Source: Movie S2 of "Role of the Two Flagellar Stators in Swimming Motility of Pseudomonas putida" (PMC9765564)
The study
The authors delete one or both flagellar stators (MotAB, MotCD) in the soil bacterium Pseudomonas putida, which has several flagella at one cell pole, and compare swimming in liquid, in more viscous fluid and in semisolid agar, a fluid-filled porous meshwork.

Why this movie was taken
It is the wild-type example of single-cell imaging inside 0.25% semisolid agar. The strain is KT2440 FliC S267C, called wild type, whose flagellin carries a cysteine so it can be dyed. Flagella are stained with Alexa 488 maleimide and the cell body with FM 4-64; the two signals were recorded simultaneously with image-splitting optics. In the overlay, green is presumably flagella and red the cell body, but the caption does not state the colours. Single panel, 60x objective, close to the surface, about 4 h after the plate was inoculated. Fluorescence was recorded at 100 frames per second; whether the file keeps every frame is not stated. No clock or scale bar is visible in the first and last frames, which look mostly like noise.

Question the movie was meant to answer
Where is the flagellar bundle relative to the cell body as the cell moves through agar, and does this arrangement change over time?

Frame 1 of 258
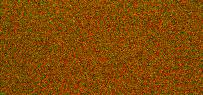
Pseudomonas putida swims with a tuft of helical flagella anchored at one cell pole. Each filament, built of FliC flagellin, is turned by a rotary motor in the envelope; MotAB and MotCD are the stators, ion channels thought to be proton-driven, that push on the rotor and supply torque. Other work on this species in liquid shows three arrangements of the bundle: trailing behind and pushing, leading and pulling, or wrapped around the body like a screw thread. A reversal of rotation switches between pushing and pulling, whereas a pulling bundle wraps without reversing, apparently through a change in motor torque (PMC5711944). Agar adds a test, because a cell in its fluid-filled pores can be blocked by the mesh and must back out or turn. Wrapping might help it slip free, but that is a guess here. With Alexa 488 on the cysteine-bearing flagellin and FM 4-64 in the membrane, bundle and body can be followed separately in this wild type, which has both stators.

At this moment no bacterium can be identified: neither label forms a rod or a helical tuft that stands out from the noise, including in the close-up. Probably no labelled cell is in the thin focal layer yet, although a faint or defocused one could be hidden, so bundle position and swimming state remain unknown.

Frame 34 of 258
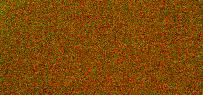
A flagellated cell is probably nearing the edge of the imaged region, though none can yet be resolved. A diffuse glow in what is presumably the Alexa 488 flagellin signal builds up at one corner of the field by about frame 12. It peaks briefly around frames 17 to 21, drops to about half by frame 22, and is weak now. Because it persists in one place for tens of frames while the noise elsewhere reshuffles, it is more likely real than flicker. It has no helical outline and no matching FM 4-64 rod beside it, which would fit a tuft lying above or below the focal layer or just outside the field. Shed filaments or uneven background light could also produce it.

If every recorded frame was kept, this interval lasts about a third of a second, time enough for a freely swimming bacterium to travel several body lengths. A source that lingers could therefore be a cell held up in an agar pore, with the brief peak a moment when its flagella came nearer to focus, but that is a guess. Bundle position is still unreadable.

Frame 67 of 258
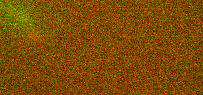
A cell now seems to be swimming into view with its body in front and its flagella behind, which would fit a bundle pushing the cell. The flagellin glow stays faint at the corner until about frame 56. By frame 61 a weak FM 4-64 patch may lie just inside it, and by frame 67 both signals are stronger and farther into the field, with the body patch still on the inner side. Two labels shifting together support a flagellated cell over shed filaments or uneven background for the present signal.

The separation argues against a fully wrapped bundle, in which flagellin would overlap the body. This remains tentative: both signals are defocused, no helix is resolved, and an offset between the split channels could mimic some separation. If every frame was kept, the entry takes only about 0.1 s, so this is active swimming rather than slow drift. Whether this cell made the earlier glow, perhaps while held in a pore, is unknown.

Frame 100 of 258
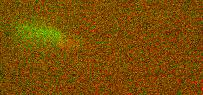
The cell swims in with its bundle trailing, then stops advancing, as if its front has met the agar mesh. Through about frame 78 the FM 4-64 body leads and the flagellin signal follows, now drawn out into a streak whose brighter end lies next to the body, probably where the filaments converge on the flagellated pole. This strengthens the reading of a pushing bundle and still argues against wrapping.

From about frame 78 to 100 the body stays almost in place while the far end of the bundle swings sideways, so the streak pivots about its body end. If every frame was kept, this stall lasts about 0.2 s. A trapped cell whose bundle keeps pushing could pivot this way, with the flexible hooks letting the bundle tilt against the body. But individual filaments and their rotation are unresolved, so paused motors or movement out of the focal plane could also explain the halt. No switch to pulling or wrapping is visible yet.

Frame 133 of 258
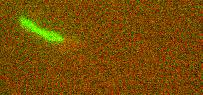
The cell is still held in place, and its flagellar bundle is changing behind it. The body-side end of the bundle barely moves from frame 100 to 133, about 0.3 s if every frame was kept. The faint FM 4-64 body stays just beyond it, so the wild type is neither wrapped nor backing out.

The flagellin signal starts broad and frayed, narrows unevenly until about frame 122, then brightens quickly into one compact, gently bent band by frame 133. Its free end swings sideways mostly after frame 127. The filaments may be gathering into a tighter bundle, or slowing so that their motion blurs less. A tuft tilting into the focal plane would look similar. The body does not sharpen as well, which argues against the whole cell simply rising into focus.

Swinging about a fixed base fits filaments bending at their flexible hooks while agar holds the body, though the obstacle is inferred. This could precede a motor reversal, but rotation direction cannot be read.

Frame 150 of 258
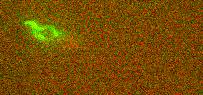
The bundle has probably just stopped spinning steadily, and its filaments are now buckling next to the held cell. From frame 133 to 141 the bundle stays a smooth, bent band, which fits helices turning fast enough to blur within an exposure; so the earlier brightening was probably not the main slowdown. At frame 144 a wavy, helix-like outline appears, as expected if rotation slows sharply or pauses. By frame 147 the body-side part folds, and by frame 150 it has opened into a loop or separated strands, while the free end draws slightly toward the body.

If every frame was kept, this takes under 0.1 s. A motor reversal could do this by twisting the filaments against their former direction. In other polar flagellates, such buckling near the base can precede wrapping. Uncoordinated motors could also splay the tuft. The faint FM 4-64 body still lies beyond the bundle, so wrapping is not yet visible.

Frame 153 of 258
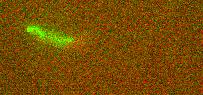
The tuft pulls out of its buckled state and draws into one band again, so the loss of order was brief. The open loop closes by frame 151 as flagellin gathers into a dense clump toward the free end, joined to the body by a fainter, diffuse stretch. By frame 153 the clump has thinned into a long band with a small bend at its free tip. The filaments are probably turning again and rebundling, starting from a kink that moved outward, but rotation direction is unreadable. If every frame was kept, this takes about 0.03 s, fast enough for motor-driven reshaping.

The bundle's body-side end now reaches roughly where the faint FM 4-64 patch lay, and that patch seems to lie slightly farther ahead. Renewed pushing may have nudged the cell forward. Filaments starting to slide over the body, an early step of wrapping, could look similar, but clear overlap is not visible yet.

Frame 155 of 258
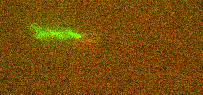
The cell is moving forward again with its bundle trailing, so the tuft is probably pushing it out of its hold-up. The body-side end of the bundle advances by a similar amount in each of the two steps, and the faint FM 4-64 patch keeps its place just ahead. This favours the forward nudge suggested earlier over filaments sliding onto the body, and makes wrapping after the buckling less likely for now. If every frame was kept, this takes only about 0.02 s, too brief to call a sustained run.

The bundle also straightens along much of its length and swings more into line with the body, while its free tip stays bent and moves forward less. Thrust at the flagellated pole, with drag on the tail, could stretch out the remaining kink in this way. An uneven, slightly wavy outline suggests helical filaments not fully blurred by rotation, but noise prevents reading their speed or direction. Whether the motors reversed or merely paused therefore remains open.

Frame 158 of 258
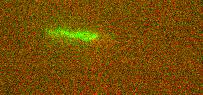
The cell is now swimming, with its bundle pushing from behind, rather than just being nudged out of its hold-up. Both ends of the bundle advance by about a third of its length from frame 155 to 158, and the faint FM 4-64 patch advances nearly as far and keeps its place just ahead. The free tip now keeps pace with the base, so the tuft is being carried along with the body instead of stretching out or sliding over it. This further weakens the wrapping alternative.

The bundle stays fairly straight while its wavy outline changes at each step, and its body-side end tilts one way and then the other. Turning helices sampled at different phases could look like this, but the frames are too sparse and noisy to give speed or handedness. By frame 158 the free half is thinner and dimmer, probably because it tilts out of focus. The uneven advance of the base may partly reflect helix phase, so it need not mean contact with agar.

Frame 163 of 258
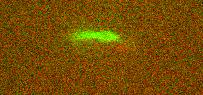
The cell is now in a short run, with its bundle still pushing from behind. Both ends of the bundle advance by roughly 40-50% of its length over five frames, slightly slower than in the previous interval. If every frame was kept, and if the bundle is about 5 µm long, this is about 45 µm per second, faster than the mean of about 25 µm per second measured for pushing cells of this species in liquid (PMC5711944). The length is a guess, though bends about 2 µm apart, the pitch reported there, would fit it. The cell is therefore probably crossing an open, fluid-filled pore rather than forcing its way through agar.

The free half of the tuft spreads and dims from frame 159 to 161, then gathers by frame 163 into a brighter, smoother band. Because the cell keeps advancing, this is probably loose filament ends or a tail dipping out of focus, not another loss of drive. The smoother outline could fit faster rotation, but speed and direction remain unreadable.

The faint FM 4-64 body stays ahead, now slightly off the bundle's line. The hooks could allow such a tilt, though channel offset could contribute. No wrapping is visible.

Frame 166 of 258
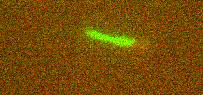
The cell keeps running with its bundle pushing, and the tuft swings into line with the body. Both ends of the bundle advance by about a third of its length in three frames, similar to or slightly faster than the earlier pace, so no new block by agar is evident. The body-side end shifts sideways toward the faint FM 4-64 patch's line of travel while the free end tilts the other way. The patch, off the bundle's axis at frame 163, lies nearly straight ahead of it by frame 166.

This supports a real change in hook angle, since a fixed channel offset would not remove the misalignment so neatly, although the body is faint. The tilt could be part of a regular wobble, because the spinning bundle makes the body counter-rotate, or a one-off realignment.

A mid-length step at frame 164 softens into a gentle curve, as helices caught at different phases could do. The bundle stays compact, with no sign of buckling or wrapping.

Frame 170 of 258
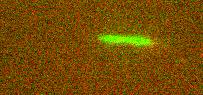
The cell keeps running with its bundle pushing, and the tuft swings round until it trails almost directly along the path of travel. The body-side end advances in a nearly straight line by about a third of the bundle's length over four frames, while the free end moves sideways into the track behind it. Drag on a trailing tail, together with flexible hooks, would align it this way. One sideways swing cannot separate this from part of the regular wobble suggested earlier.

The steps get slightly shorter toward frame 170, so the pace is a little below that of the previous interval. This may be early drag from agar or motion tilting out of the focal plane, but helix phase shifts the apparent ends enough to make it uncertain. A step in the outline at frame 169 softens by frame 170, again fitting turning helices. The very faint FM 4-64 patch remains just ahead of the base, with no sign of wrapping.

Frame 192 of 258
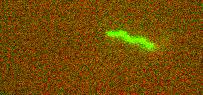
The cell's run ends almost at once, and its motors then probably slow while it is held again. The body-side end of the bundle creeps forward slightly by about frame 174 and then stays almost in place along the path, so the slower pace noted at frame 170 was probably the start of this halt, perhaps against agar.

The bundle stays a broad, smooth band until about frame 182, as if its helices still turn fast enough to blur. Its free end bends aside at frame 183, and by frame 185 a wavy outline with roughly two turns appears and persists to frame 192. Its crests change between views, so the filaments are turning slowly or being reshaped; a pause before reversal and heavier load are both possible. At frames 190 and 191 gaps open within the tuft, first near the base and then in the free half, and close by 192. Filaments may be parting briefly as they fall out of step, or a slowly turning helix may be caught at two phases in one exposure. This repeats the earlier sequence of stall, then visible helix, but without a lasting collapse so far.

The bundle also tilts, its base shifting sideways. The very faint FM 4-64 patch stays ahead, now off the bundle's line, which fits bending at the hooks. No wrapping is visible.

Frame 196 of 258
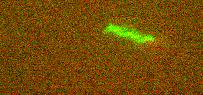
The held cell's motors are probably still turning its tuft, slowly enough for single helical shapes to show. The body-side end of the bundle dips at frame 192, hooks the other way at 193, nearly disappears into a smooth band at 194, then dips at 195 and hooks at 196. Such changing shapes make a full pause less likely, but whole-bundle views three frames apart are no more alike than neighbouring ones, so no rotation rate can be read. In liquid, motors of this species turn at about 200 turns per second when pushing or pulling (PMC5711944), which would blur a helix within one exposure of about 0.01 s; a visible helix therefore suggests much slower rotation here. Slow turning would fit motors working against heavy load in a blocked cell, though a lull before reversal would look similar.

The bundle gains no ground along its path but shifts sideways by about a tenth of its length, continuing the earlier drift. The very faint FM 4-64 patch remains beyond its base, so the bundle still trails, without the earlier loop and without visible wrapping.

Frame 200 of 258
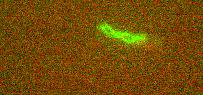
The cell has probably begun backing up: its bundle, until now trailing, starts to lead and pull the body. Both ends of the bundle hardly move until frame 198, then shift toward the free end, covering about 15% of the bundle's length by frame 200. The faint FM 4-64 patch seems to follow behind the base, so the filaments are not simply sliding over the body.

A motor reversal would explain this, since a helix that pushes when turned one way pulls when turned the other. The tuft looks loosened into strands at frame 197, forms a clear two-turn helix at 198, then blurs, as if rotation slowed and resumed. The base keeps its hook from 196 to 198, which also fits a brief near-stop before the reversal.

Backing out would free a cell blocked by agar. But the shift is brief, rotation direction is unreadable, and elastic recoil of the mesh could also push the cell back. No wrapping is visible.

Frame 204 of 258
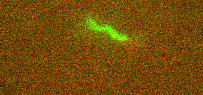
The cell is now swimming backward, its bundle leading and pulling the body out the way it came. The bundle's body-side end retreats by about 40% of its length in four frames, mostly from frame 202 to 204. The faint FM 4-64 patch follows behind it. A retreat that gains speed favours motor-driven pulling and makes the elastic recoil I suggested earlier less likely.

A wavy helix of about two turns is sharp by frame 202. From then to frame 204, its middle bends stay almost fixed in the surroundings while the bundle's base moves past them. Relative to the moving tuft, the wave therefore shifts toward the body, as a pulling helix should. Such low slip could mean corkscrewing through confining mesh, but faster rotation sampled at this rate could mimic it.

The free tip advances less and stays dim, probably by tilting out of focus. A collapsing bundle could also look shorter, but flagellin does not visibly overlap the body, so wrapping remains unsupported.

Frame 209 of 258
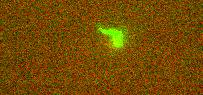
The cell's body keeps travelling backward after its bundle has stopped, so the tuft buckles and is thrown over the body. From frame 204 to 208 the faint FM 4-64 patch retreats by nearly half the bundle's length, about one body length, while the bundle's body-side end hardly moves after frame 205. The patch thus passes that end and comes to lie alongside the bundle, on the free-tip side. From frame 207 the free tip draws toward the body by about a third of the bundle's length. The body-side half thickens, then folds by frame 209 almost at a right angle to the thin free half, overlapping the body. If every frame was kept, the collapse takes about 0.03 s. Since frame 198 the body itself has retreated by most of a bundle's length, so the pulling was real and not just bundle shortening.

In liquid, a pulling bundle of this species starts to wrap by bending strongly near its pole and then coiling over the body, without a motor reversal and probably through a change in torque (PMC5711944). That sequence fits here and makes early wrapping likely. The body may also have swung round its flagellated end, since that pole is not marked. A tuft tilting along the line of sight would look short and thick too, but would not carry the body past the bundle's base.

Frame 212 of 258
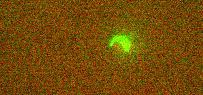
The tuft has come apart and re-formed as an arch around the body, and the cell has stopped backing up and begun to move forward again, so its flagella are probably wrapping. At frame 210 the folded bundle splits: a thin strand lies apart from the thick part, on the side away from the old free tip, so the filaments are probably splaying out of step. By frame 211 the flagellin forms a two-limbed arch, with the FM 4-64 patch in its hollow. By frame 212 one limb is thinner and the other thicker, and the old extended tail is gone. During pushing the body lay about half a bundle's length ahead of the bundle's middle; now the two nearly coincide.

If every frame was kept, this takes about 0.03 s. Body and flagellin advance together by more than a third of a body length, back along the original direction. In liquid, a cell going from pulling to wrapped usually keeps its direction (PMC5711944), so a wrapped cell moving this way would need its flagellated pole to have swung round during the collapse. A splayed tuft, or one helical turn seen obliquely, could also form an arch, and turns along the body are not resolved, so wrapping is probable, not established.

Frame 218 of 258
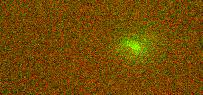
The tuft has probably settled into steady rotation while staying folded against the body, which strengthens the case for wrapping. Flagellin alternates between an oblique band (frames 214, 216 and 218) and a bright clump separated from a diffuse patch (213, 215 and 217). Three repeats favour a turning helix over random splaying. If every frame was kept, this means about 50 turns per second, though faster rotation sampled at this rate could look the same and direction is unreadable. The thick-and-thin arch at frame 212 may already have been one phase of this cycle.

A weak FM 4-64 glow overlaps or fills the gap between the patches, as expected if filaments cross the body on its near side, then its far side. No long tail reappears. The oblique band shifts by about half the arch's width over six frames, so a slow, screw-like movement is possible. Its dimming suggests the cell is leaving focus. A short tuft spinning toward the viewer could look similar, and the body is still unresolved.

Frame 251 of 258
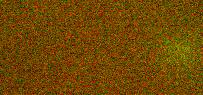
The cell is swimming again with its flagella still folded along its body, so the wrapping that seemed probable while it was held is probably now carrying it out. The compact flagellin pattern barely advances until about frame 235, then picks up speed. From then to frame 251 it travels about two body lengths, in about 0.16 s if every frame was kept. Its pace is roughly half that of the earlier pushing run; in liquid, wrapped cells of this species also swim more slowly than pushing ones (PMC5711944). Throughout, the label shifts between a crosswise band and a clump beside a diffuse patch, with no long tail leading or trailing, as filaments crossing a body turn by turn would.

The FM 4-64 signal mostly stays close to the middle of the flagellin, although a bundle pushing along this path should trail well behind it. Around frames 237 to 240 flagellin even extends ahead of the body, but at frame 245 a clump lies behind a mixed glow of both labels, which could be the filament ends at the rear of a wrapped cell. A foreshortened tuft is less likely over so long a path, yet not excluded, because no turns are resolved. By frame 251 only a broad, mixed glow remains, so the cell has moved out of focus. The flagellin was still bright at frame 240, so the dimming noted at frame 218 was not yet a departure.

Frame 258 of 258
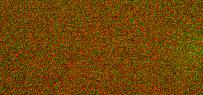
The cell is leaving the imaged region, probably still swimming, but how it carries its flagella can no longer be read. From frame 251 to 253 the broad flagellin glow, with perhaps some FM 4-64 signal mixed in, shifts outward. It then fades against the edge of the field, and by frame 258 only a weak trace remains there. If every frame was kept, this takes about 0.07 s, so the exit fits the run that began around frame 235. Much of the dimming probably comes from the cell passing above or below the focal layer, which makes its speed uncertain.

No band, clump or helix shows in the glow, so these frames neither support nor weaken wrapping. The movie's best-supported arrangement remains a trailing, pushing bundle. The stalls, the backing up with the body following its bundle, and the later overlap of body and flagellin show that one wild-type cell rearranged its bundle in passing through. Wrapped swimming is probable, and the agar obstacle remains an inference.

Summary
*Pseudomonas putida* swims with a tuft of helical flagella at one pole, turned by motors that MotAB and MotCD drive. Times assume every frame was kept. One cell enters body first around 0.6 s, with its flagellin signal trailing, so the bundle is pushing. It stalls from about 0.8 s, presumably against agar. At 1.44-1.50 s the bundle shows a helical outline and then buckles into a loop beside the body, probably because rotation slowed or reversed. It re-forms within about 0.03 s and pushes the cell through a short run until about 1.7 s. The cell stalls again, and at about 1.98-2.08 s it backs up by about two body lengths with its bundle leading. As the bundle stops, the body travels past its base, and by 2.12 s the tuft has collapsed around the body. The compact cell moves forward by about a body length, pauses, and moves off again from about 2.35 s, leaving on the side toward which it had been running and fading by 2.58 s. Wrapping is probable; motor reversal and contact with agar remain inferences.

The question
The movie largely answers this. The bundle clearly trails the body during the forward run: in frames 153-170, including frame 166, flagellin lies behind a faint FM 4-64 patch and both advance together. The arrangement also clearly changes: the bundle buckles at frames 147-150 and loses its long tail after frame 207. At frames 198-206 the bundle leads and the body follows, so pulling is well supported though brief. At frames 210-249 body and flagellin nearly coincide, whereas in the pushing run the body lay more than half a bundle's length from the middle of the flagellin, and they mostly stay together as the cell travels. The ΔmotCD movie of the same study shows similar overlap in a compact swimming cell. Wrapping is therefore probable, but no filament turns are resolved along the body. This is one cell, so it cannot show how common each arrangement is.

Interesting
1. Both clear stalls preceded visible helices and buckling. Blocked motors might slow or reverse under load, or the coincidence may be chance. Low confidence with two events; compare reversal timing before and after contact in many cells, with the agar mesh labelled, including stator and chemotaxis mutants.

2. Buckling had two outcomes: rapid rebundling after frame 150, when the bundle had been pushing, but lasting folding after frame 207, when it had been pulling. In liquid, wrapping of this species was seen to start from pulling and not from pushing (PMC5711944), so the earlier mode may decide the outcome. Moderate confidence in the difference, low in its cause. Test with faster three-dimensional imaging of locked-rotation and stiffened-hook strains.

3. The cell left in its original forward direction after backing up and folding; cells of this species often leave agar traps in the direction they entered (PMC12205082). Wrapped cells in liquid travel flagellated pole first (PMC5711944), so a wrapped cell leaving this way must have turned end for end. The body's passage past the bundle's base at frames 205-208 could be that turn, or only the bundle folding back over it. High confidence in the direction, low confidence in the turn. Marking the flagellated pole with a fluorescent motor protein would distinguish these.

